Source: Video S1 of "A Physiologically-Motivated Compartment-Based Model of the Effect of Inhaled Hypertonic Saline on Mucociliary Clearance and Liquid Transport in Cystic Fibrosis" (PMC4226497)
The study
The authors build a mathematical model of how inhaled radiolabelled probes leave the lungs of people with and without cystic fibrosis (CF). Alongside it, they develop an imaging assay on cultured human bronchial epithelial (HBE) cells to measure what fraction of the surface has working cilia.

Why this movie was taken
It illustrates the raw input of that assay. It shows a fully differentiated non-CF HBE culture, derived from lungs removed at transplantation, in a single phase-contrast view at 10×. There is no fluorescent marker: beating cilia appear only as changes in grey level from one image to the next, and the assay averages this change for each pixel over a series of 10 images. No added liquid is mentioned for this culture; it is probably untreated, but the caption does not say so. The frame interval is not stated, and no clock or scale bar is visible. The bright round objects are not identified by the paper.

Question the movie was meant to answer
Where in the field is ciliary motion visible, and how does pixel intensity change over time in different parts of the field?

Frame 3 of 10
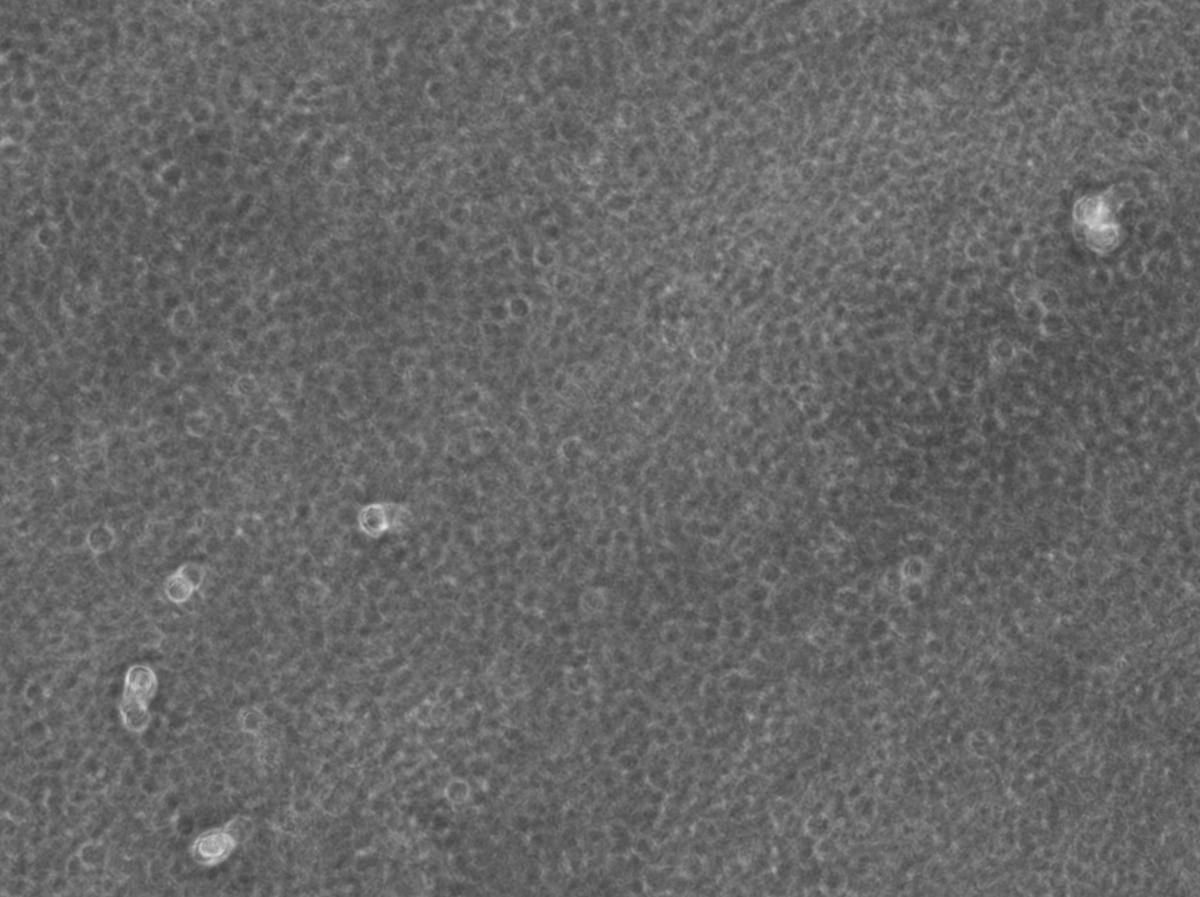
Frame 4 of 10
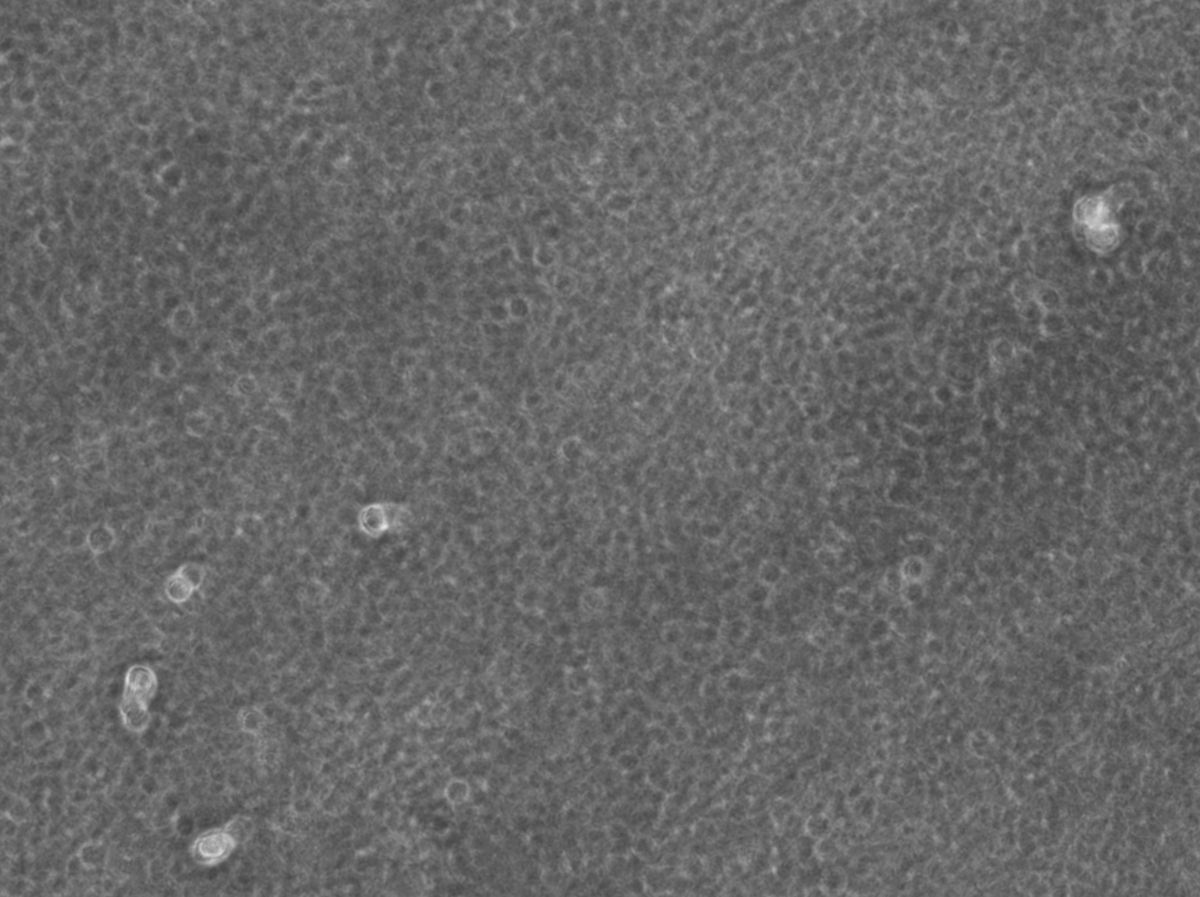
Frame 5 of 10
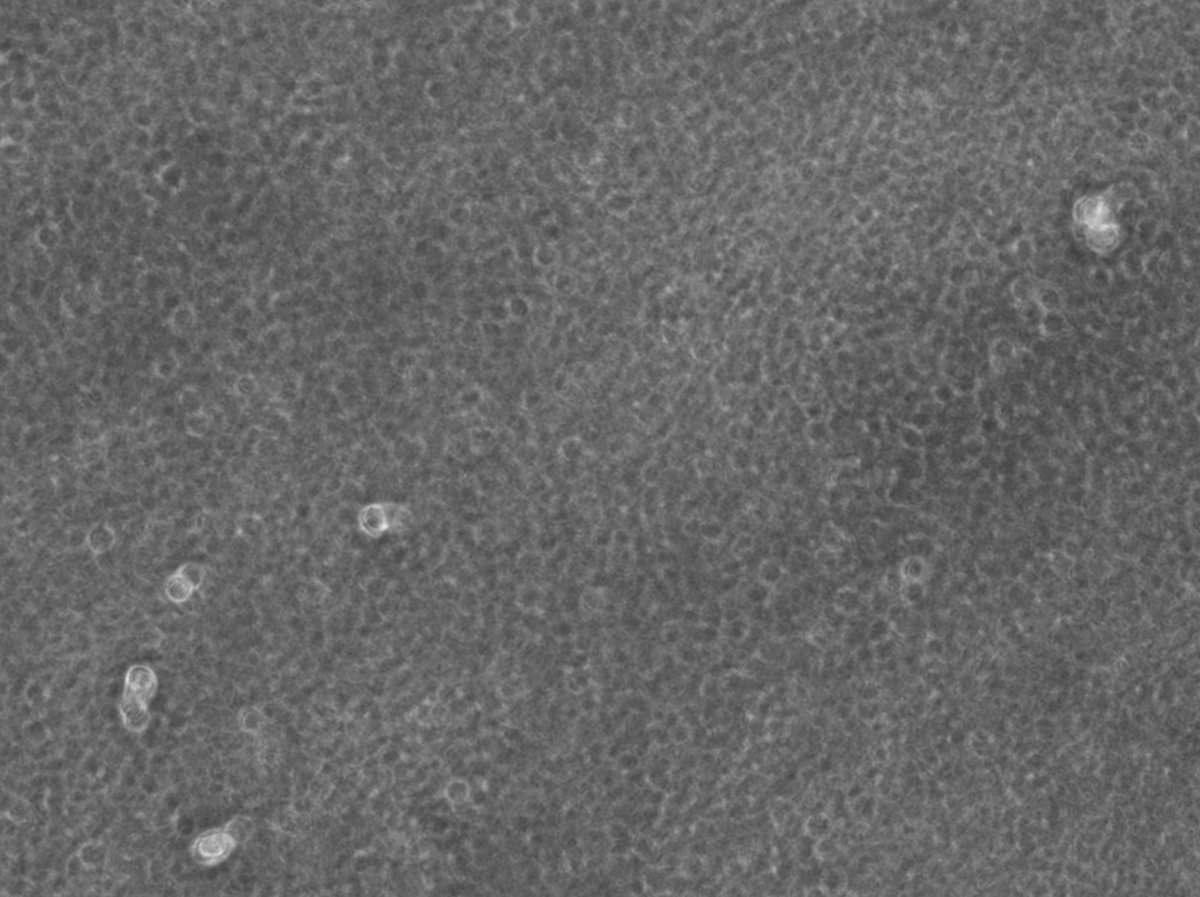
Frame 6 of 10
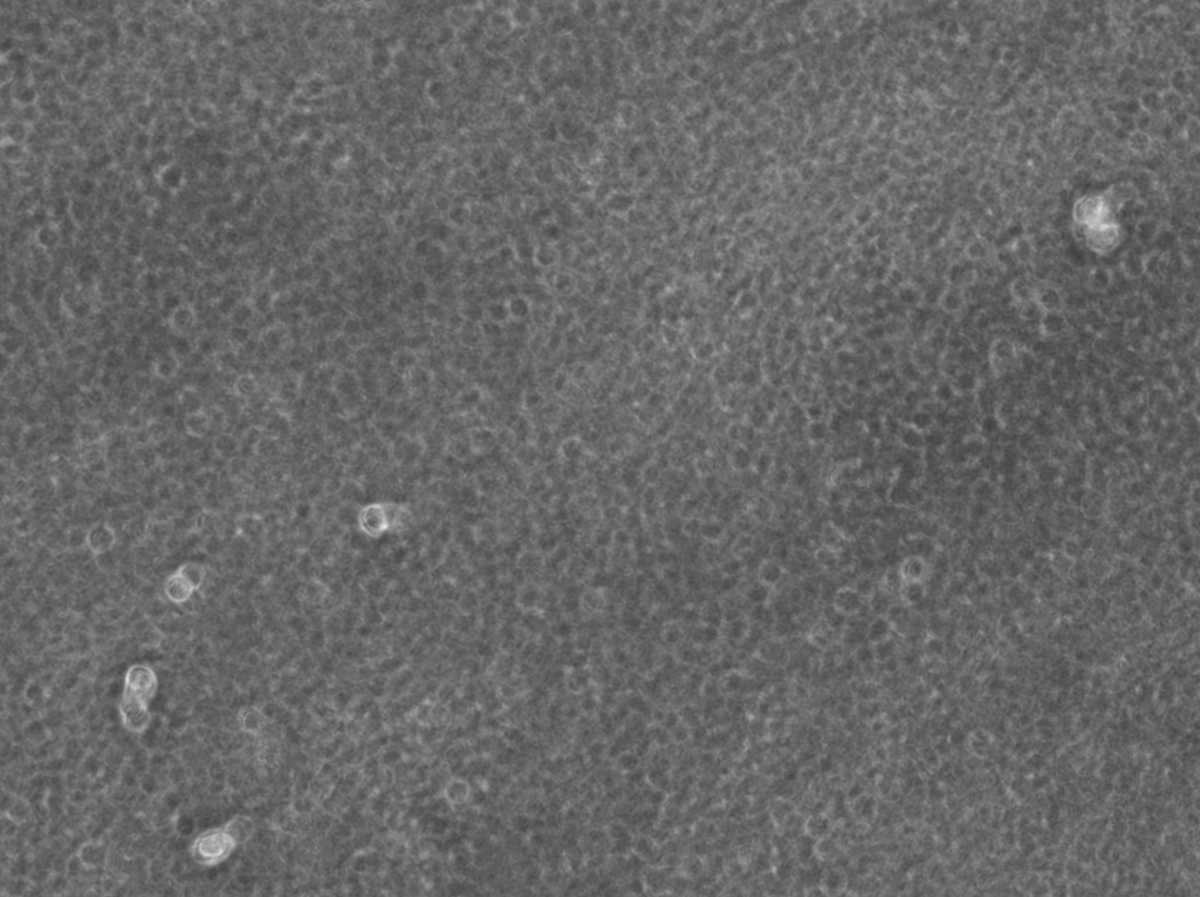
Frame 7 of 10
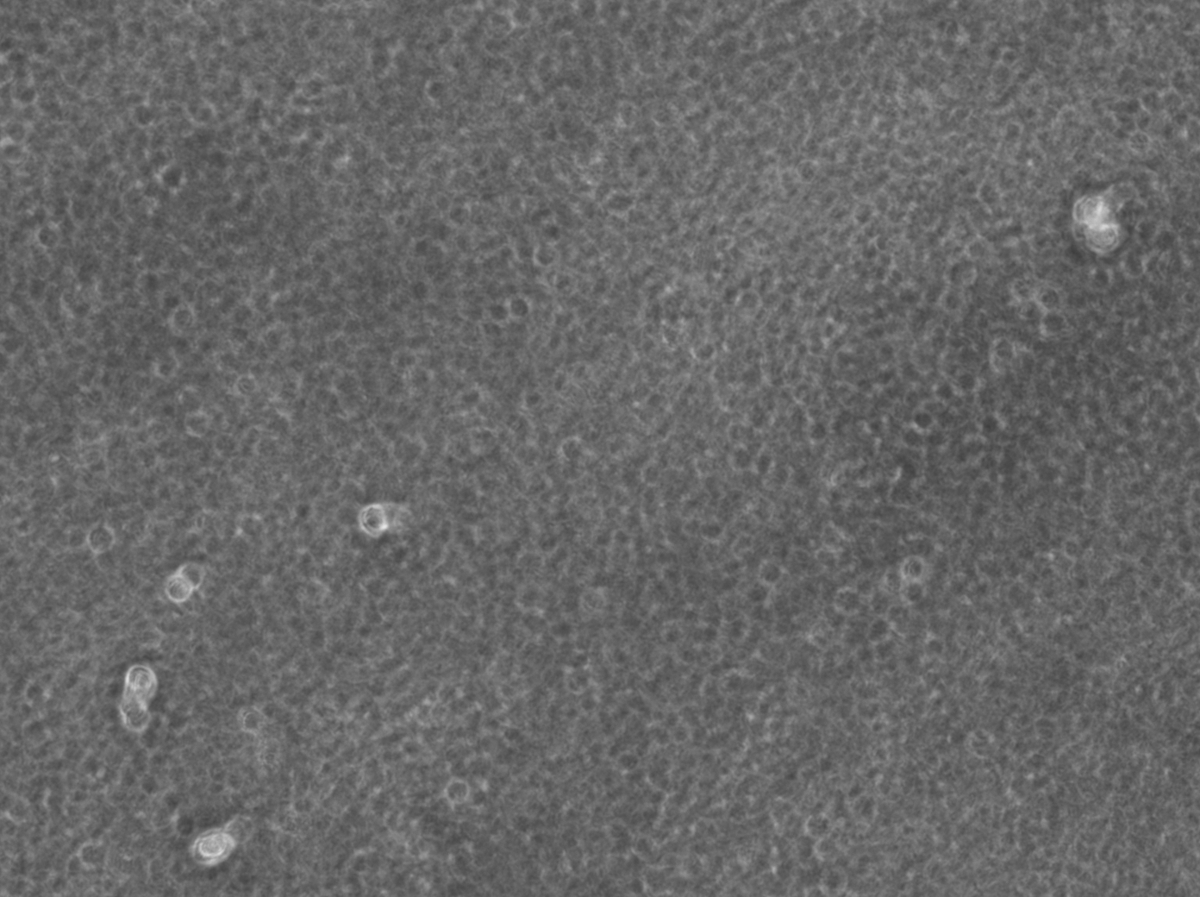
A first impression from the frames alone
Four separate surface swirls of mixed handedness share one sheet with still epithelium between them. Seen: texture turns counter-clockwise in three zones and clockwise in one, with nearly constant epithelium between them. Known: circular ciliary order can drive such swirls in bronchial cultures. Inference: each patch sets its ciliary axis locally, and nothing couples the patches across the sheet. The still gaps are the unexplained part. They could be non-ciliated cells, ciliated cells whose strokes cancel, or places where mucus is stuck. Opposite directions within one field rule out a single whole-dish flow as the cause.

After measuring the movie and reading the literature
Opposite airway swirls with flickering ground between
In one movie of one sheet of cultured human airway cells, four patches of surface texture rotate, three counter-clockwise and one clockwise, and the ground between them that looked still does not drift but flickers in fixed cell-sized spots, probably from beating cilia.

Nothing in this movie tests cause directly: there is no beat direction, stain, tracer, frame interval or second culture. What can be tested is motion.

Four of four zones rotate, three counter-clockwise and one clockwise. There are nine distinct images, since frames 1 and 2 are identical, with almost no drift. Shifts grow steadily over one to four frames, and direction scores of 0.31 to 0.46 stand well above the largest value, 0.05 to 0.09, from 330 circles placed in the gaps. Shuffling frame order was inconclusive, as nine frames are too few. The top-right zone is half outside the field and is the least certain. Opposite senses rule out one dish-wide flow, as the first reader said.

Speed rises outward in all three zones profiled. Angular speed is nearly constant over much of the right and upper-left zones, but the centres turn faster and the right zone has a slower rim, so 'rigid disc' is only an approximation. The cells beneath do not travel. Mucus carried by cilia is the natural reading, though the material is not identified.

The 'nearly constant epithelium' is not constant. The gaps show no circular drift, and a swirl of 15 % strength would have been found at 80 of 80 sites for large swirls and 60 of 80 for small ones. But 1,673 of 2,763 gap tiles flicker above three times the quiet floor in two sets of frames with none in common. The flicker stays in place, does not accumulate, and does not follow brightness or contrast. Beating cilia are the likely cause. About a quarter of tiles are quiet enough to lack them, and a few spots creep. Cancelling strokes, no visible mucus, and stuck mucus cannot be separated; clear liquid may flow unseen.

The source paper names three 'hurricane' regions here and contrasts them with quieter ground, without direction. Its change map, Figure S2, was not available. Khelloufi and colleagues already reported independent swirls of both senses, some turning at constant angular speed, in human bronchial cultures. Gsell and colleagues described small beating patches without large-scale transport, and argue that mucus flow aligns cilia, so 'nothing couples the patches' is not established.

What is left is one field where swirls and flickering, non-rotating ground lie side by side. High-speed imaging of beat direction across a swirl edge, with beads in the gap, would settle it.

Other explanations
1. One whole-dish flow, drift or vibration: excluded by opposite senses and drift of 0.1 px or less; <0.02.
2. Aliased metachronal waves. FOR: frame interval unknown. AGAINST: shifts grow with lag, texture correlation still 0.20-0.31 at lag 4 in the three main zones (0.17 top right); 0.05.
3. Gaps mainly non-ciliated. FOR: 24 % of tiles are not above 2 times the floor in both halves. AGAINST: the rest flicker reproducibly; 0.15 as the main cause.
4. Ciliated gaps whose strokes cancel. FOR: flicker without circular drift. AGAINST: beat direction unreadable; 0.35.
5. Beating gaps without textured mucus, so flow of clear liquid is invisible. FOR: moving texture ends while speed is still high in upper left and bottom. AGAINST: the slower rim of the right zone suggests continuous, sheared material there; no tracer; 0.35.
6. Stuck mucus over beating cilia; 0.1.
7. Gap flicker from camera noise, compression or jitter. AGAINST: rho 0.86 with no shared frame, no link to gradient or brightness. FOR: quiet tiles also show some spatial correlation (0.26 at 1 px), so the noise is not purely white; 0.05.
Options 3-6 may hold in different places.

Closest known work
NEAREST: PMC5799192 (Khelloufi 2018, opened). SAME: human bronchial cultures, several clockwise and counter-clockwise swirls in one chamber, independent of one another, equal probability of each sense, mucus patches at constant angular velocity, swirls over circularly ordered cilia. DIFFERS: beads stay immobile where ciliated cells are lacking; here the non-rotating ground flickers.
PMC7242329 (Gsell 2020, opened). SAME: model with both senses; a disordered state of 10-20 um beating patches and no large-scale transport. DIFFERS: that state followed mucus washing and was representative of the whole chamber; here swirls and flickering ground are adjacent.
PMC10339259 (passages only): measures the fraction of surface with clearance; beat is detectable weeks before effective propulsion.
PMC4975472 (abstract only): model of one axisymmetric swirl.
LEFT AS NEW: only the side-by-side case of swirls and flickering, non-rotating ground in one field, n=1.

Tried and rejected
Cross-correlation without removing the static image: dominated by the fixed cells; signs agree, magnitudes too small. Frame-shuffle null: inconclusive with 9 frames, replaced by gap circles. Simulated white noise as the floor: too lenient because real quiet tiles have some spatial correlation; replaced by a floor from quiet tiles chosen in one half and measured in the other. Description as sharply limited rigid discs: withdrawn, since the right rim is slower and centres turn faster. Hidden swirls in gaps: none above the largest gap score by construction; injections show sensitivity of about 15 % amplitude at large radius and 20 % (78 of 80) at small. Beat frequency not attempted: no frame interval. Figure S2 not available. Further literature searches gave no closer match.

